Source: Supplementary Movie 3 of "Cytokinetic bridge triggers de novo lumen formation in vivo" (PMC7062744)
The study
The authors film living zebrafish embryos during the first day of development, while cells assemble into Kupffer's vesicle (KV), the fluid-filled left-right organizer. They ask whether and how cell division contributes to building this organ.

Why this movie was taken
The authors needed fluorescent markers to follow division in live embryos, and this movie is part of testing one of them. It is a single panel, a three-dimensional rendering of one cell followed through mitosis; no drug or laser treatment is mentioned. White is PLK1-mCherry, a tagged form of Polo-like kinase 1, an essential mitotic kinase. Blue is Sox17:GFP-CAAX, a transgenic marker of the plasma membrane of KV cells. Neighbouring cell outlines may also be visible. The file has 11 frames of 150 by 150 pixels; the time between frames and the scale are not given, and no clock or scale bar is visible in the first and last frames.

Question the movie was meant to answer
Where is PLK1-mCherry in the cell, and does its distribution change as the cell goes through mitosis?

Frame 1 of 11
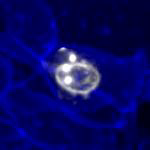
The cell is probably in late G2 or prophase, loading Polo-like kinase 1 onto the structures it will soon reorganise. PLK1-mCherry forms an almost continuous oval rim that fits a still intact nuclear envelope, encloses fainter patches that could be chromatin or nucleoplasmic kinase, and concentrates in three very bright foci. One focus sits just outside the rim, one on it, and one appears inside it, though in a projected rendering that last focus could lie above or below the nucleus. Two of the three may be duplicated centrosomes; the third could be a kinase aggregate or other body, and later frames should show which foci become spindle poles.

In other cells, PLK1 docks through its polo-box domain on phosphorylated partners, matures centrosomes, promotes Cdk1 activation and helps dismantle the nuclear envelope, then moves to kinetochores and later to the spindle midzone and midbody. Here, Sox17:GFP-CAAX outlines the membranes of this KV-lineage cell and its neighbours, which are assembling the left-right organizer. No spindle, chromosome plate or furrow is visible yet. The movie will test whether the tagged kinase follows that itinerary, and so whether it can report mitotic stage in the living embryo.

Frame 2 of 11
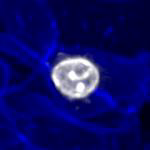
The nucleus is taking on much more PLK1 while its envelope still looks closed, which fits a cell advancing through late G2 or prophase. The PLK1-mCherry rim has become brighter, thicker and rounder, with denser stretches along it, and the interior that was mostly dim now carries a diffuse haze. In other cells PLK1 enters the nucleus before mitosis and binds nuclear pore proteins, whose phosphorylation helps dismantle the envelope. That probably explains the loaded rim here, although the movie shows recruitment and not kinase activity.

The bright bodies have also rearranged: none now stands clear outside the rim, and within the nuclear outline there is a compact focus plus another joined to a curved band. They could be centrosomes moving over the nuclear surface and seen in projection, or intranuclear bodies such as nucleoli or condensing chromatin. With this time gap they cannot be matched one to one, so my centrosome assignment remains open. The rim shows no obvious break, and no spindle is visible.

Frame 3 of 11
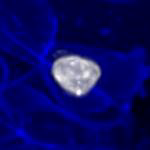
The nucleus is losing its bright PLK1 rim while the kinase evens out inside it, as expected of a cell in prophase approaching envelope breakdown. The PLK1-mCherry rim drops by roughly 15% while the interior rises by less than 10%, so the two are now almost equal. The signal still ends at a sharp edge, so the kinase remains confined and the envelope has probably not opened widely. Release of PLK1 from the rim fits better than a burst of import, because the total nuclear signal falls rather than rises; a change in depth or rendering contrast could contribute.

The curved band and the large compact body have given way to smaller, weaker spots. This favours intranuclear bodies, perhaps disassembling nucleoli, over centrosomes for at least the band. The spots could be early kinetochores or condensing chromatin, but are unresolved. One intense focus sits on the nuclear edge where the outline tapers, making it the best centrosome candidate. Microtubules pulling there might explain the nucleus's more angular shape, though none are labelled. No second pole is clear.

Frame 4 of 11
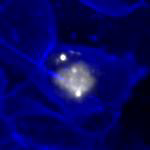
The nuclear envelope has probably just broken down, taking the cell into prometaphase. The smooth, sharply bounded nucleus has become a smaller, dimmer cloud of PLK1-mCherry with blurred edges, as expected if the nuclear kinase is now free to disperse into the cytoplasm. The total visible signal falls by about 40% with no matching rise in the cytoplasm; dilution below what the rendering shows could hide it, and some kinase may have been degraded or rebound elsewhere.

One intense focus stays at the edge of the cloud, where the centrosome candidate sat in the last frame, and remains the best candidate for a spindle pole. The second pole is ambiguous. An intense, newly visible focus lies on the far side but stands well clear of the cloud, so it may be a centrosome or a kinase aggregate; a weaker spot inside the cloud, on that same side, is the other candidate. Faint clusters near the cell membrane beyond the isolated focus may be further aggregates or vesicles. The remaining spots in the cloud could be kinetochores, where PLK1 gathers in other cells, but without a chromosome or kinetochore marker this remains a guess.

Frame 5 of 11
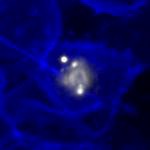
The cell is now probably building a bipolar spindle in prometaphase. The PLK1-mCherry cloud has shrunk and resolved into two curved bands bowing around a dimmer centre, and they converge toward bright foci at opposite ends. One end is the centrosome candidate, which now sends a short extension into the cloud. The other is the weaker spot that lay inside the cloud in the last frame, now brighter and at its edge. The two have moved roughly a fifth farther apart, as expected of maturing poles moving outward, though a shift in viewing depth could contribute.

The isolated, very bright focus is less likely to be the second pole, since it has barely moved and lies off the spindle axis. It may be a kinase aggregate or a body in an overlapping cell, but an extra centrosome is not excluded. Other PLK1-mCherry-expressing KV cells in this study also carry bright bodies that are not spindle poles.

The bands could be kinase on spindle fibres, or on kinetochores and chromosomes arranged around the spindle; neither is labelled. No compact metaphase plate or furrow is visible.

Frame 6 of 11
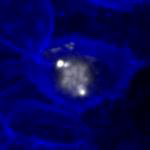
The cell appears to be lengthening and turning its spindle while still in prometaphase. The two PLK1-mCherry poles now sit farther apart, by roughly a sixth in this view, and their axis has tilted by about 17 degrees, mainly because the pole near the isolated focus has shifted sideways. Motors pushing the poles apart and cortical pulling on astral microtubules could do this, though tilting in depth would look similar.

Between the poles, the two bands have merged into a broader, grainy field with no dim centre. This could be PLK1 on many kinetochores still scattered around the spindle, plus spindle-associated kinase; no aligned plate is resolved.

The very bright body now almost touches the shifted pole. Dynein may be drawing an aggregate in, or overlap in projection may explain it; an extra centrosome remains possible. Faint clusters again lie between the spindle and the nearby membrane, much where some were seen as the envelope opened, so they are probably a recurring cytoplasmic pool, such as kinase-bearing vesicles or aggregates, moving through the rendered depth. Material in an overlapping cell is also possible. No furrow is visible.

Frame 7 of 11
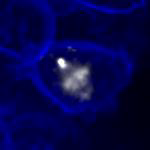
The cell is probably gathering its chromosomes at the spindle equator, approaching or reaching metaphase. The even, grainy PLK1-mCherry field has condensed into a brighter, lumpy band lying almost at right angles to the line between the poles, with dimmer signal tapering toward each end. This is the arrangement expected if the kinase sits on kinetochores drawn into a plate, with a weaker pool on spindle fibres, and it supports the kinetochore reading of the earlier field. The band's two lumps lie side by side along the equator, so they do not suggest sister chromatids separating toward the poles.

The pole away from the very bright body has faded from a sharp focus to a diffuse patch. PLK1 may be leaving that centrosome, or the pole may have tilted out of the best-imaged depth. The opposite pole now fuses with the bright body into one elongated spot, so its own level cannot be judged. The membrane outline is clearer and shows no furrow.

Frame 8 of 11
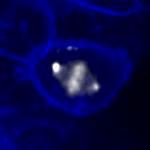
The cell has probably reached metaphase and is swinging its whole spindle toward its own long axis. PLK1-mCherry at the equator has tightened from two broad lumps into a narrower, more continuous bar, with dimmer cones tapering to both poles, as expected of kinase on kinetochores in an aligned plate plus a weaker spindle pool. The pole axis and the bar have turned together by roughly 30 degrees, while pole separation grew only slightly, so the spindle is rotating as a unit. In other cells, cortical dynein pulling on astral microtubules does this; neither is labelled here.

The far pole is a sharp focus again, so its earlier fading was probably a depth effect rather than lasting loss of PLK1. The very bright body moved with the rotating spindle and stays at its other apex, which favours physical attachment to that pole, or a kinase-rich centrosome, over a body in another cell. The small clusters near the membrane stayed put, so they are probably not spindle parts. No furrow is visible.

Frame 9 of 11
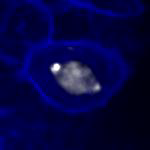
The cell has probably just entered anaphase, with sister chromatids starting to part. The equatorial PLK1-mCherry bar has spread along the spindle into a broad, grainy, spindle-shaped body. Its peak falls by about a third, but the signal summed over the body between the poles drops only about 6%, so most of the kinase has spread out rather than left. In another zebrafish cell filmed in this study with the same marker, the PLK1 plate broadens into a similar grainy body about 20 seconds before splitting in two. In human cells PLK1 remains on attached kinetochores at the metaphase plate (PMC7803464), so it can travel with separating chromatids. No two sets are resolved yet, so partial release from kinetochores, chromosomes slipping out of alignment, or a change in viewing depth remain possible.

The spindle has almost stopped turning: its axis shifts only a few degrees, and the poles are at most about a tenth farther apart, so strong spindle elongation has not begun. The stable poles also argue against tilting of the whole spindle. The very bright body now has a dimmer companion on its outer side, probably the pole itself, favouring a pole-associated aggregate over one oversized centrosome. The cell keeps its proportions, with no furrow, and the clusters near the membrane have mostly faded.

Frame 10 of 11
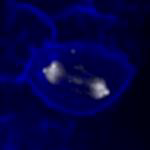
The cell is well into anaphase, segregating its chromosomes. The single spindle-filling PLK1-mCherry body has split into two compact masses, each close to a pole focus, with a wide gap between them. The masses are probably sister chromatid sets with kinase still on their kinetochores, which supports reading the earlier broadening as the start of separation. Each mass lies much nearer its pole than the old equator did, and the poles are roughly 40% farther apart, so kinetochore fibres have probably shortened while the spindle elongated along its settled axis.

Faint PLK1 streaks cross the gap, probably the first kinase on central-spindle microtubule bundles, where PRC1 recruits it in other cells to promote cytokinesis. Trailing chromatin is not excluded.

The very bright body has faded to a modest spot near its former place, while the pole focus moved beyond it, supporting an aggregate separate from the centrosome. The cell is slightly longer, with no clear furrow.

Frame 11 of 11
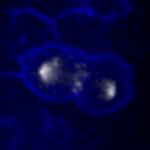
The cell has moved into late anaphase or early telophase and begun cytokinesis. The membrane now pinches in between the chromatid sets, deeply on one side and only slightly on the other, cutting the cell's waist by roughly 40% and giving a two-lobed outline still open across the middle. An actomyosin ring probably drives this, though none is labelled.

PLK1-mCherry has gathered from faint streaks into a brighter, patchy band across the midzone, midway between the poles and close to the furrow plane. This supports the central-spindle reading over trailing chromatin, and in another zebrafish cell filmed in this study such a PLK1 band coincides with the central-spindle motor MKLP1. In human cells, midzone PLK1 phosphorylates HsCyk-4 to recruit Ect2, which activates RhoA and promotes furrowing (PMC2680334), although Ect2 at the membrane rather than the midzone may be the essential pool (PMC5177604).

The two polar masses are roughly a third farther apart but the poles less than a tenth, so the chromatids have probably closed on their poles. One mass is now a crescent without a separate focus, so its pole is only approximate.

Across the movie, the tagged kinase moves from nuclear rim to nucleoplasm, then poles and probable kinetochores, then midzone, so its distribution can report mitotic stage. No midbody or abscission is visible.

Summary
A dividing KV-lineage cell rebuilds its interior in sequence, and PLK1 moves to each structure as it does so. Times are frame numbers because the interval is unknown. In frames 1–2, PLK1-mCherry loads onto the rim of an apparently intact nucleus; in frame 3 the rim weakens and the kinase is almost even across the interior. The envelope has probably broken down by frame 4, when the kinase becomes a blurred cloud. A bipolar spindle is recognisable from frame 5, and PLK1 condenses into an equatorial band by frames 7–8, probably kinetochores in a forming plate. The spindle meanwhile turns toward the cell's long axis. The once angular Sox17:GFP-CAAX outline becomes a smoother oval, but stays about 1.4 times longer than wide from frame 6 to frame 9, so any mitotic rounding is partial. The equatorial signal spreads along the spindle in frame 9 with little loss, probably early anaphase, then splits into two polar masses in frame 10. In frame 11 PLK1 marks the midzone and the membrane furrows close to it. In human cells, midzone PLK1 helps recruit Ect2 and promote such furrowing (PMC2680334).

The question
PLK1-mCherry changes location throughout mitosis. It occupies the nuclear rim (frames 1–2), nucleoplasm (frame 3), a dispersing cloud (frame 4), spindle poles plus a field between them (frames 5–6), a probable metaphase plate (frames 7–8), probable separating chromatids (frame 9), segregating masses at the poles (frame 10) and the midzone beside the furrow (frame 11). The movie answers clearly that distribution changes with stage, and partly which structures carry the kinase. The poles and midzone are well supported by geometry, and a companion movie of the same marker shows the same order from plate to midzone, where PLK1 overlaps MKLP1. Kinetochores, spindle fibres and the exact moment of envelope breakdown are inferred without markers. It follows one cell, stops before a midbody forms, and reports tagged protein, not kinase activity.

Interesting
The spindle axis turns by roughly 55 degrees in projection between frames 4 and 9, while the cell's long axis, measurable from frame 6, hardly moves; it then stays nearly fixed through anaphase. Cortical dynein may be orienting the division along the cell's long axis, which could influence where daughters sit in KV. Other work found that KV spindles rotate faster in the hour before lumen formation, with some of those cells extruded (PMC12148018); whether this cell belongs to that group is unknown. The turning is fairly sure, its cause a guess. Full three-dimensional tracking, and disrupting NuMA or dynein, would test it.

A very bright PLK1 body accompanies one pole, fades in frame 10 and is barely detectable, if present, in frame 11. It may be an overexpression aggregate that is dissolved, or degraded through APC/C, which targets PLK1 at mitotic exit in other cells (PMC2635356). Other PLK1-mCherry KV cells in this study carry similar bodies, some persisting after division. Confidence is moderate for an aggregate, low for its fate. Lower expression, a centrosome marker and a degradation-resistant PLK1 would help.

The furrow is deeper on one side in frame 11. This could reflect polarised ingression, as in other epithelia, but one projected frame makes confidence low. Imaging myosin with apical and basal markers through abscission would test it.

